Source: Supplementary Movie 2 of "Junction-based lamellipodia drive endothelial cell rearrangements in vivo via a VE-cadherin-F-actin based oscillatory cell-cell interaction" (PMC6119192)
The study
The authors film endothelial cell-cell junctions in living, anaesthetised zebrafish embryos to learn how endothelial cells rearrange while a new vessel, the dorsal longitudinal anastomotic vessel (DLAV), forms by the joining of neighbouring sprouts.

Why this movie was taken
It is part of the basic description of junctions in untreated embryos, at higher time resolution than the overview movie. The embryo, about 32 h post fertilization, carries Tg(BAC(cdh5:cdh5-ts)), which makes full-length VE-cadherin, an endothelial junction protein, fused to the fluorescent protein Venus. Single panel, one channel, inverted contrast: darker means more VE-cadherin-Venus. In the early DLAV, junctions between two cells can appear as separate closed rings. Confocal stacks were taken every 60 s; the printed clock (min:s) runs from 00:00 to 19:00 over 20 frames. Black arrows were added by the authors to mark sites of interest. The scale bar is not labelled in the movie; the matching figure uses 5 µm, so 5 µm is likely but not certain.

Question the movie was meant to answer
How do the shape of an endothelial junction and its VE-cadherin signal behave from minute to minute, and does this depend on the position along the junction?

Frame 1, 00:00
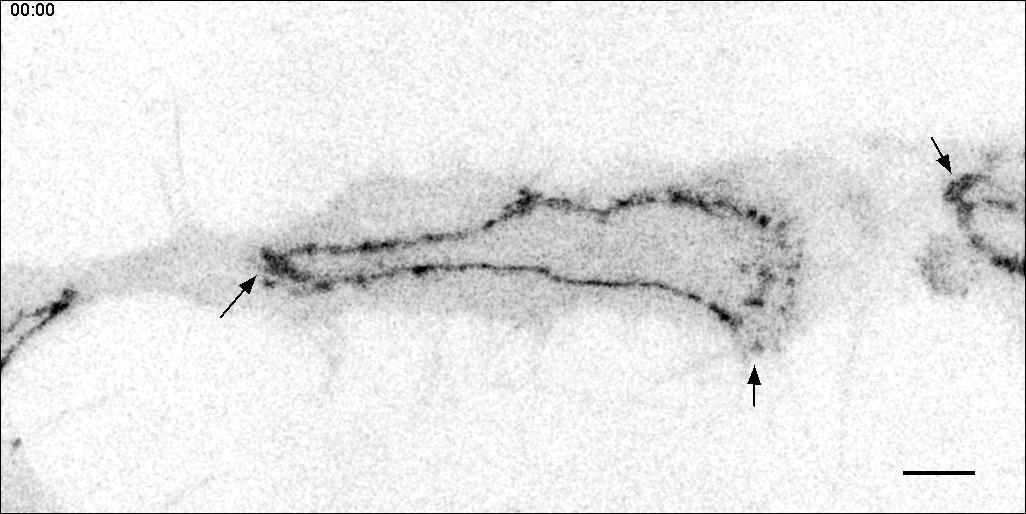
Endothelial cells are building the DLAV here: sprouts from neighbouring segments have met along the back of the embryo, and their cells adhere and rearrange to make a continuous tube. VE-cadherin molecules on the two cells bind each other across the contact, and catenins link them to actin inside, so the junction must hold the cells together yet stay remodelable. Where two cells overlap, the junction encloses the shared patch as a ring. In other work on this vessel, the membrane inside the ring becomes apical and opens as a luminal pocket, and rings enlarge as the cells rearrange (PMC8380458, PMC11564304); a single frame cannot show that movement.

One ring, stretched along the vessel axis, dominates this frame, with parts of neighbouring rings at both sides. Its long sides are thin, nearly continuous VE-cadherin lines, suggesting settled adhesion. The poles differ. One is narrow and compact, with dense VE-cadherin; the other is broad, with VE-cadherin broken into puncta and short segments spread over a band several micrometres deep (if the bar is 5 µm). That band probably marks contact being made or rearranged, perhaps over an actin-driven protrusion, but disassembly would look similar in one frame. Fainter VE-cadherin in the membrane outlines the cells and a few fine, filopodia-like extensions. The minute-by-minute series tests whether poles remodel more than sides.

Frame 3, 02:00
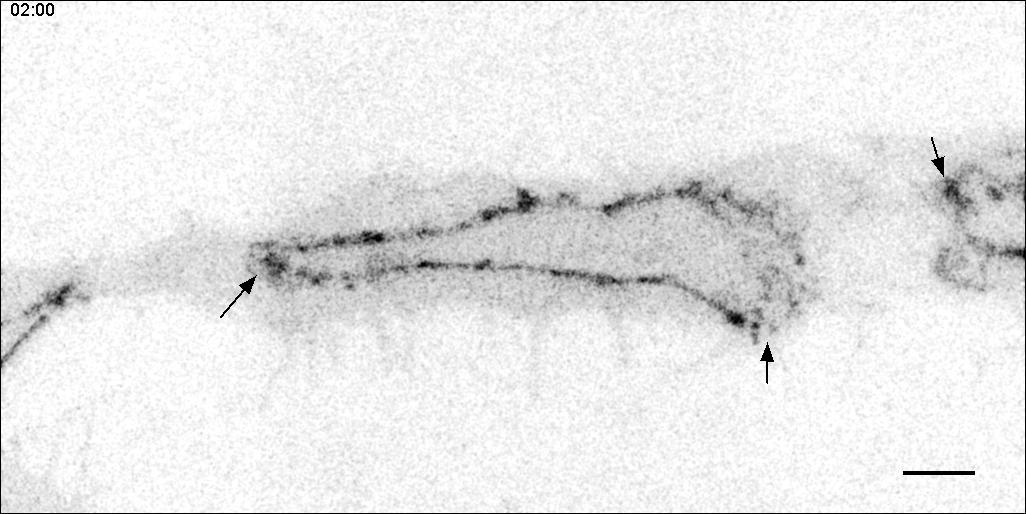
Within two minutes the endothelial cells reorganise VE-cadherin at the ring's poles while keeping the long sides in place. At the broad pole, puncta partly line up into an arc at 01:00, then scatter again into a different pattern by 02:00, and the adjoining stretch of one side spreads into a looser band. The outermost puncta lie at most about a micrometre further out, too little to call advance. The narrow pole also loosens into puncta with a faint rim just beyond it, so its compactness in my first note was only momentary. The neighbouring ring's pole similarly goes from a dense hook to a diffuse patch, then a clump with a fainter arc.

Such turnover probably reflects cadherin clusters forming and dispersing as actin-driven membrane extends and pulls back; actin is not labelled, and membrane ruffling through the stack could contribute. The sides, probably under steadier tension, keep their course despite small gaps and brightness changes.

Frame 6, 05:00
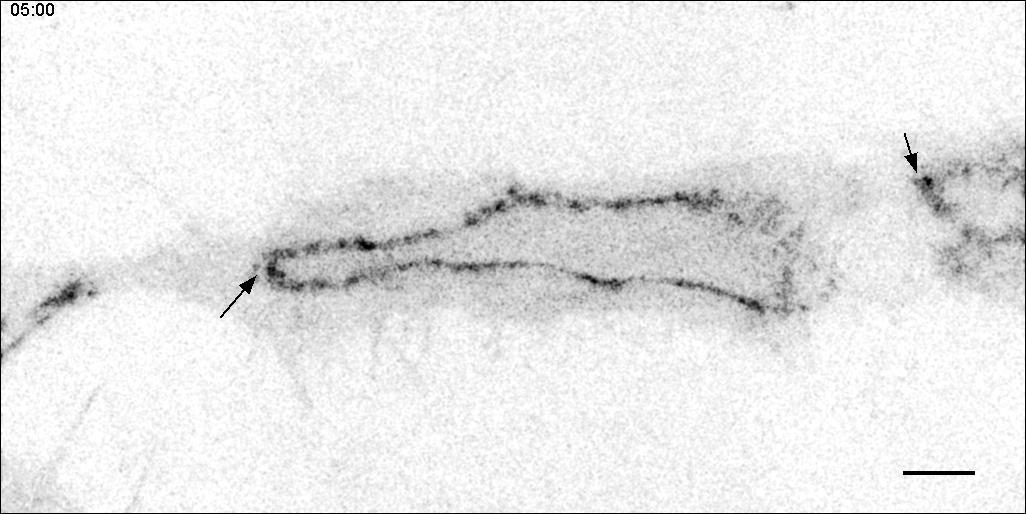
The endothelial cells now seem to extend the contact at the broad pole and consolidate it at the narrow one. At 04:00 faint VE-cadherin puncta appear roughly 1.5 µm beyond the earlier limit (if the bar is 5 µm), and at 05:00 a faint outer front remains, with a short inner segment behind it. The extension is local: at the pole's marked corner, the outermost puncta seen through 02:00 are gone by 03:00, so contact is lost at the corner while it is gained at the front. The long side ending in a dense clump now continues as a thin line toward this pole. Probably a lamellipodium-like protrusion carries dispersed cadherin forward, and new trans-bonds then gather into a junction behind it. In cultured endothelium, actin-driven lamellipodia make new VE-cadherin contacts this way and are largest at cell poles (PMC5738342), but ruffling remains possible.

The narrow pole gathers its loose puncta into a continuous hook and loses its faint outer rim, so it is not advancing. The neighbouring ring's dense tip shifts nearly 2 µm toward the broad pole by 03:00 and stays there, while its fainter loop spreads into a patch. The long sides mostly keep their course, and one fills a gap, consistent with steadier adhesion.

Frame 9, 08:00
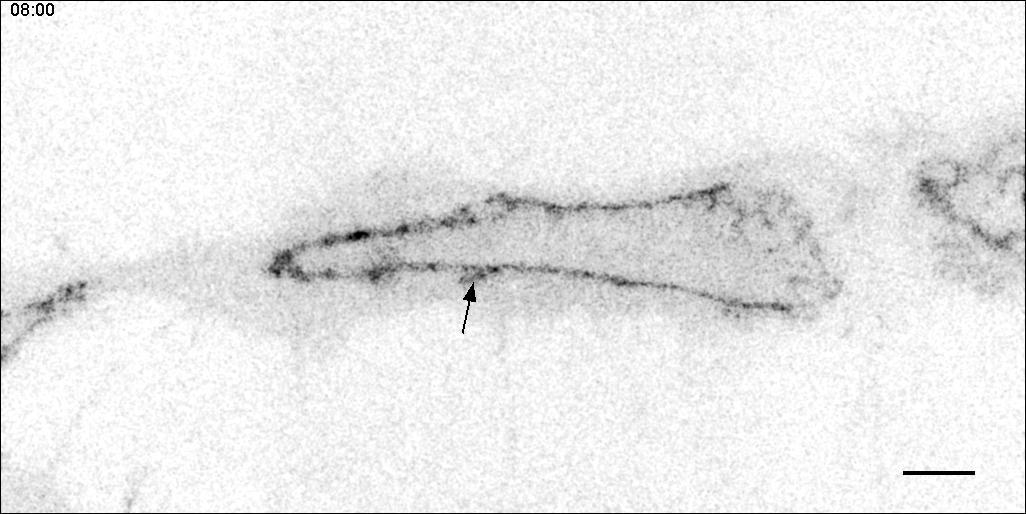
The endothelial cells now organise VE-cadherin at the outer edge of the broad pole, in more than one attempt. At 06:00 a thin, faint rim already outlines the outer front, with a fine process reaching about 3 µm beyond it (if the bar is 5 µm). The rim is broken again at 07:00 and redrawn by 08:00 as an uneven line with a loose mesh behind it. Meanwhile the inner segment of 05:00 condenses into a small patch, still present at 07:00 and mostly dispersed by 08:00. The front itself gains little ground. My earlier idea that the lasting junction would form from the inner segment therefore looks wrong. More probably, trans-bonded cadherin accumulates at the protrusion's forward edge while the older contact dissolves or its clusters move forward; this marker cannot separate those routes.

The narrow pole changes from hook to diffuse patch at 07:00 to dense clump, without net advance.

The sides are not inert. On the long side marked by the authors, a smooth line at 07:00 gains a short outward spur, about 1 µm long, by 08:00, and part of the opposite side loosens into a mesh. Small protrusions may test the contact here too, but a single-frame spur is weak evidence. Most of both sides still hold their course.

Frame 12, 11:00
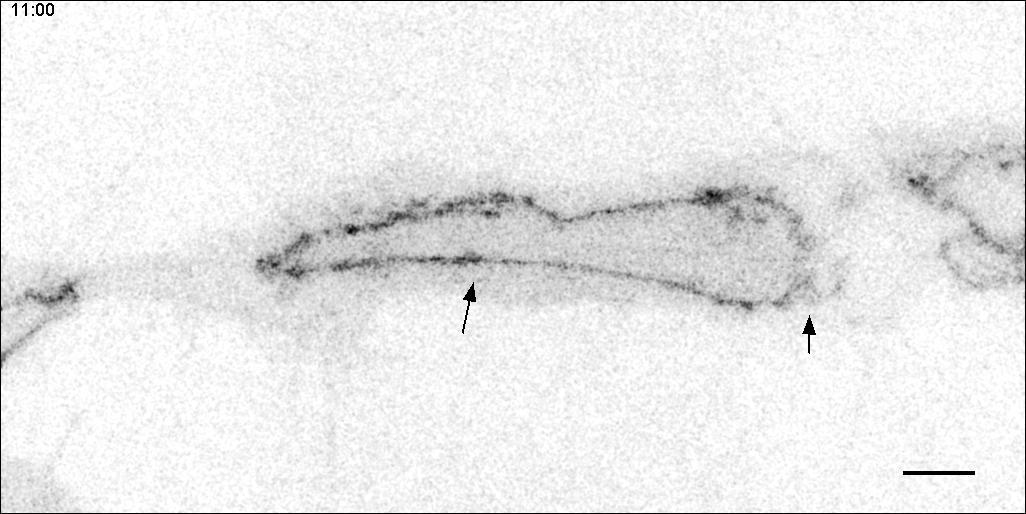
The endothelial cells consolidate the broad-pole contact, then apparently begin extending it again. The thin VE-cadherin rim of 08:00 thickens into a nearly continuous arc by 10:00, settling slightly inward. At 11:00 a faint second arc lies about 2 µm beyond it (if the bar is 5 µm), at the corner the authors newly mark. The older junction therefore remains while cadherin appears ahead of it, probably on a fresh protrusion. The outer arc reaches only the 08:00 limit, so it could instead be contact left behind.

The spur on the marked side was real: it persists at 09:00, becomes a thickening by 10:00 and is nearly smooth at 11:00, so the cells reabsorbed it. Opposite, the broken side rejoins through partly doubled strands beside a persistent kink, suggesting local changes in tension. The sides thus remodel too, but mostly return to a line.

The narrow pole gains under a micrometre. Beyond the broad pole, the neighbouring ring's diffuse cadherin patch resolves into a small side loop, perhaps another forming contact.

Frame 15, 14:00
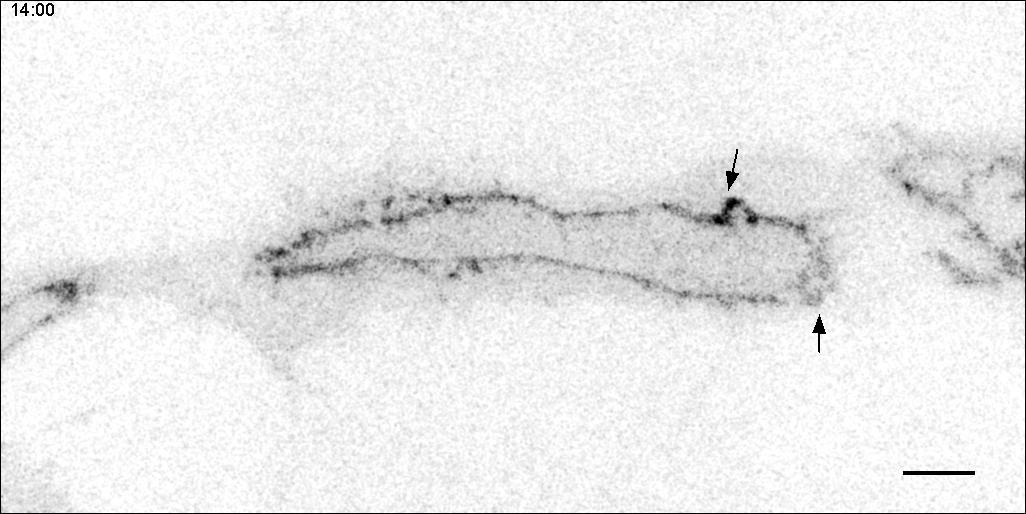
The endothelial cells move the broad-pole contact forward, apparently by building a new one ahead of the old. The inner VE-cadherin arc is still a line at 12:00. At 13:00 it fades while the adjoining side forks into inner and outer strands, and by 14:00 a porous band lies about 1 µm further out (if the bar is 5 µm), within the former outer arc's reach. This favours that arc having been new contact rather than residue, although the band has not consolidated.

Doubling also appears far from this pole. At 12:00 the same long side that carries the newly marked site gains a punctate outer strand, about 4 µm long and just over 1 µm outside the line, in its half nearer the narrow pole; outer puncta remain there at 14:00. Probably a lateral protrusion is making contact outside the old junction.

The newly marked site remodels unevenly. Its strands are doubled at 12:00 and 13:00. By 14:00 the flanks lie along the inner strand while a very dense peak stays near the old course, leaving a sharp fold. VE-cadherin may be crowding where the junction is slack or tethered; an active protrusion is also possible.

Outward puncta return where the earlier spur was reabsorbed, suggesting repeated local activity. The narrow pole opens into two ends without advancing. The neighbour's side loop opens to a short segment, so it has not matured into a stable contact.

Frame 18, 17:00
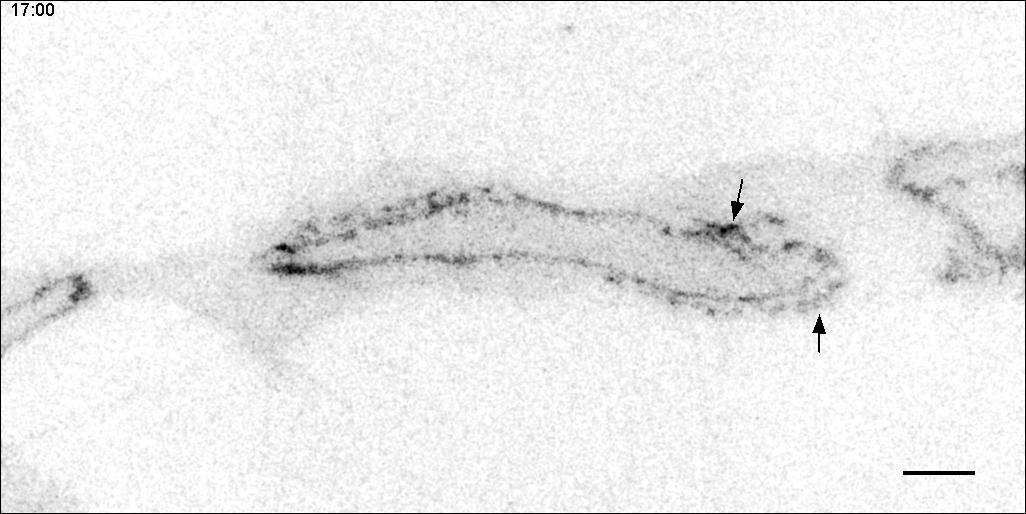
The endothelial cells keep rebuilding the broad-pole contact, and double strands of VE-cadherin now run along much of both sides. Beside the pole, VE-cadherin forks again at 15:00 into an inner arc and an outer strand. By 17:00 the side nearer the pole marker runs as an inner line and a punctate outer strand, just under 1 µm apart (if the bar is 5 µm). On the opposite side, the doubling that began at 12:00 spreads from the mid-ring bulge to the narrow pole: by 16:00 two broken strands about 1 µm apart extend along roughly 10 µm. New contact may be forming outside the old junction on both sides, but neither strand has yet taken over.

The sharp fold keeps its dense peak through 16:00, then flattens into a branched patch. Between it and the broad pole, the side breaks into fragments, one lying further out. Crowded cadherin is probably spreading as tension or the underlying membrane shifts, so the fold was not stable. At the earlier spur site, the outward puncta gather back into the line, a second cycle of extension and reabsorption.

The broad pole gains roughly 1 µm, but the narrow pole, now dense on one arm, retreats about as much. The ring therefore shifts without clearly elongating; tissue drift may contribute, although the neighbour beyond the broad pole does not follow.

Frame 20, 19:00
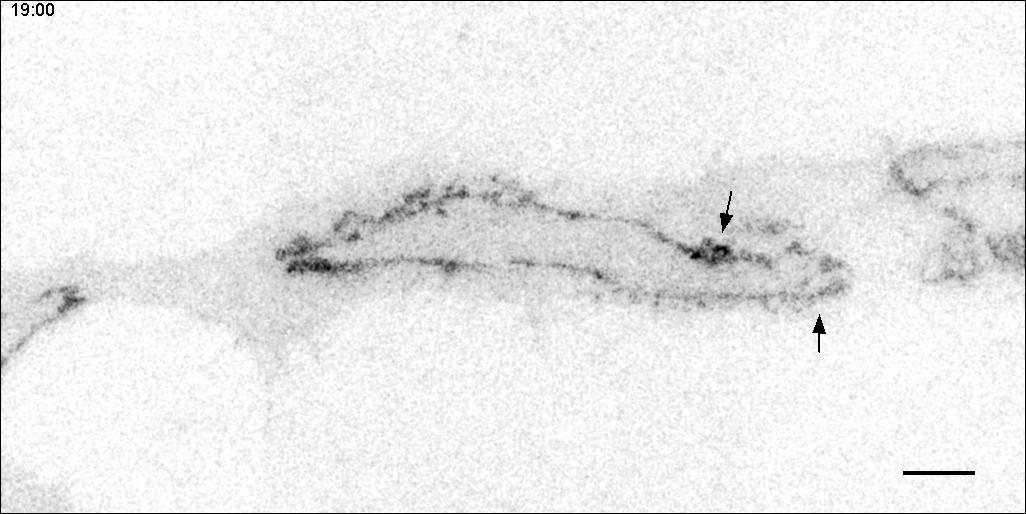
The endothelial cells now gather the scattered VE-cadherin at the marked side into one compact knot and draw this stretch of junction inward. Over both minutes the branched patch shifts about 1.5 µm toward the ring interior and slightly back from the broad pole (if the bar is 5 µm), while the line leading into it becomes continuous and nearly straight. Faint outer puncta stay behind. This suggests tension taking up slack after an outer attachment weakened. In other work on this vessel, local actomyosin constrictions straighten zigzag junctions (PMC11564304), but myosin is not labelled here and endocytosis could also concentrate cadherin.

On the opposite side, the outer strand thins to sparse puncta while a punctate row remains along the inner course, so the takeover by outer contact I proposed at 17:00 is not supported here.

The half of the marked side nearer the narrow pole does not resolve either. Its two strands stay apart and cross-link into a mesh, with a small loop near the narrow pole, while the opposite side opens a small gap. The broad pole stays punctate and gains about half a micrometre; the narrow pole retreats similarly, leaving ring length unchanged. Remodelling is thus frequent at the poles, but a long stretch of one side is now just as disorganised.

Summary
Endothelial cells build the DLAV by keeping hold of each other while their shared contacts change shape. VE-cadherin bonds form the junction, and its link to actin probably lets protrusions and tension reshape it. At 00:00 one ring has thin, nearly continuous sides, a compact narrow pole and a broad pole of scattered puncta. The cells then rebuild the broad pole in cycles: faint puncta appear over 2 µm beyond the starting limit by 04:00, a thin rim forms at 06:00, breaks, reforms at 08:00, and thickens by 10:00 while settling back about 1 µm. A second arc lies ahead at 11:00, and a porous band takes over by 14:00. The narrow pole alternates between hook, patch and clump and ends about 1 µm back. If the bar is 5 µm, the broad pole gains 3–4 µm, the ring lengthens by 2–3 µm, and the broad end narrows from about 9 to 4 µm. A side near it folds sharply at 14:00 and is drawn inward by 19:00; the rest of that side, toward the narrow pole, doubles from 12:00.

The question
The movie answers this largely for one ring. Shape and signal change within one or two minutes, and position matters. VE-cadherin at the broad pole is spread over roughly 1–2 µm, against about 0.2–0.3 µm across most side stretches. Its densest line jumps by more than 0.7 µm in about 44% of measured position-minutes, against 0–8% along four side stretches; the faint, diffuse pole signal inflates the first figure somewhat. It is not a strict pole-versus-side rule. One side twice extends and reabsorbs a spur (08:00–11:00, 13:00–16:00), and the other folds (14:00) and doubles over about 10 µm (12:00–19:00). Across 19 minutes the sides also bow outward or inward by about 3 µm, so my earlier "hold their course" applies only over short intervals. The poles differ too: only the broad one advances overall. Cultured and retinal endothelium show the same bias, with interrupted VE-cadherin and large lamellipodia at cell poles, and linear VE-cadherin with small ones along the sides (PMC5738342). Other movies of this study fit an actin-driven pole: an actin probe reaches beyond VE-cadherin, and a pole advances in a vehicle-treated embryo but not in a Latrunculin B-treated one, one ring each. This movie itself shows neither actin nor force, and its signal also bleaches.

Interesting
The neighbouring ring's near tip and the broad pole approach each other. Along the vessel axis the gap closes from about 10 to 3 µm, but they are offset across the vessel, so about 5 µm still separates the nearest junctions. Both move, so simple drift is unlikely. In the study's overview movie, neighbouring rings meet over hours, so these may too. I am confident of the approach, not of its outcome; longer imaging with single-cell labels would show it.

A dense VE-cadherin fold at 14:00 becomes a knot about 3 µm further inward by 19:00. Tension may be gathering slack junction, as actomyosin constrictions straighten DLAV junctions elsewhere (PMC11564304), or endocytosis may be concentrating cadherin. The movement is clear, the cause uncertain. Myosin imaging, laser cuts and an endosome marker could separate these.

The same side, nearer the narrow pole, changes from a mostly single line to two strands about 1 µm apart, then a bowed, looped mesh by 19:00. Lateral protrusions may be laying new junction outside the old one, or the junction may be slackening; membrane tilt within the stack could also contribute. I am confident of the doubling, not of its cause. Mosaic actin labelling with three-dimensional reconstruction would test it.

